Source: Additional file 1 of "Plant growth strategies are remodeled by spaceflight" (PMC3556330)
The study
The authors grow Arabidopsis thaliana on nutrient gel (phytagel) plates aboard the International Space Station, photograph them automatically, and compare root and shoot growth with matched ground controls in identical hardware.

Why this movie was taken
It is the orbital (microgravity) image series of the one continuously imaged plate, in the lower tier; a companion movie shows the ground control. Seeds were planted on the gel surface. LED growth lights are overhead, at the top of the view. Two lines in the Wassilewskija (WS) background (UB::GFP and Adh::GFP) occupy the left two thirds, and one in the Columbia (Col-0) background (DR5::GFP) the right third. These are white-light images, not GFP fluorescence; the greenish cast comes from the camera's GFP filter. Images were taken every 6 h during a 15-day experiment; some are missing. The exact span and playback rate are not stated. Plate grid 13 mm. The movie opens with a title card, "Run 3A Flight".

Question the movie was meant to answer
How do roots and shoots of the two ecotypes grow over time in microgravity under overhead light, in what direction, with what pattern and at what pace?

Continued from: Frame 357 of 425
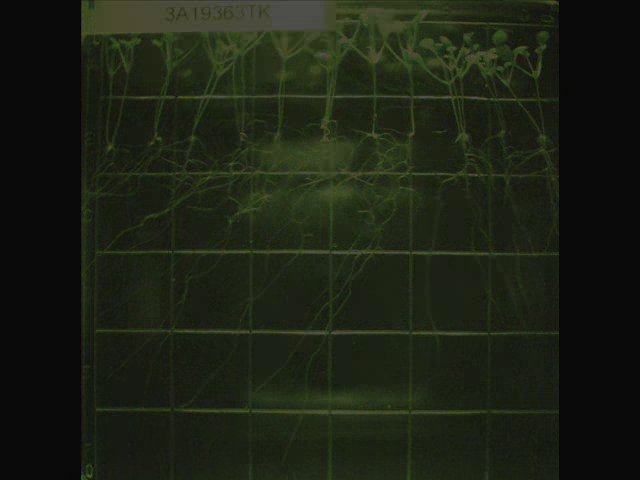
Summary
Arabidopsis seedlings probably use light to orient their axes when amyloplasts cannot settle in a consistent direction. Phototropins and auxin probably drive the unequal elongation, but neither is visible here. Times are movie frames, because missing images prevent reliable conversion to hours.

Seeds were intact at frame 91 and rooted in the next photograph (105). By frame 132 most shoots extended toward the lamps and most roots away. WS hypocotyls reached about 8 mm by frame 173, then slowed as leaves enlarged, ending at 11–13 mm against 9–10 mm in Col-0. WS primary roots waved and slanted to one shared side, more steeply after about frame 197. The longest grew from about 9 mm (frame 173) to 30 (214), 42 (255) and nearly 60 mm (296); the 173–214 gain came mostly in two jumps that probably span missing images. Col-0 roots were generally shorter, with more varied headings. Laterals appeared by frame 214 in WS and about 228 in Col-0, then spread down the primaries. Roots of both ecotypes were still advancing about 2–3 mm per photograph when the last one arrived (304). That photograph is held until 336 and then fades, so the later standstill is not an arrest of growth.

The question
The movie answers this partly. Direction is clear: in both ecotypes shoots grow toward the overhead light and most primary roots away from it (frames 132–304). Pattern is fairly clear: WS roots share a sideways slant with early waving, so neither needs gravity, while Col-0 headings vary (173, 255, 304). Relative pace is visible: from 214 to 296 the leading Col-0 root kept about four fifths of the fastest WS pace, so much of its shortfall arose earlier. Absolute rates are not recoverable because images are missing and playback is unstated. Light's role is inferred, since light direction was not changed. The matched ground-control movie shows the same side of slant in WS but closer to vertical, so gravity probably limits the slant. Plate position is confounded with genotype.

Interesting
1. WS roots lost most of their waving but kept slanting (frames 255–304). Waving and skewing may have partly separate controls, as genetic work on the ground also indicates (PMC5286820), with waving depending more on tip–gel contact or root age. Moderately sure. Test: vary gel stiffness and light direction in orbit, and image epidermal cell-file twist.

2. Some thin roots near the WS root–hypocotyl junction arched toward the lamps before running sideways (211–304); none clearly did so in the ground control. Young laterals, or adventitious roots, may respond weakly to light, with emergence angle or contact dominating once gravity is absent. Fairly sure of the path, unsure of its cause or the organ's identity. Test: light from other directions, phototropin mutants, and higher-resolution imaging of root origins.

3. WS tips ended about 20–30° to one side of their seeds in flight (304) but only about 8–17° in the ground control (its frame 240). A commentary on this work likewise describes a strong flight skew of about 40° against about 10° on the ground (PMC3533921). A built-in sideways bias may be partly corrected by gravity and poorly corrected by weak light. Moderately sure of the difference, with one plate each. Test: replicate plates in orbit, graded light intensity, and fractional gravity on a centrifuge.

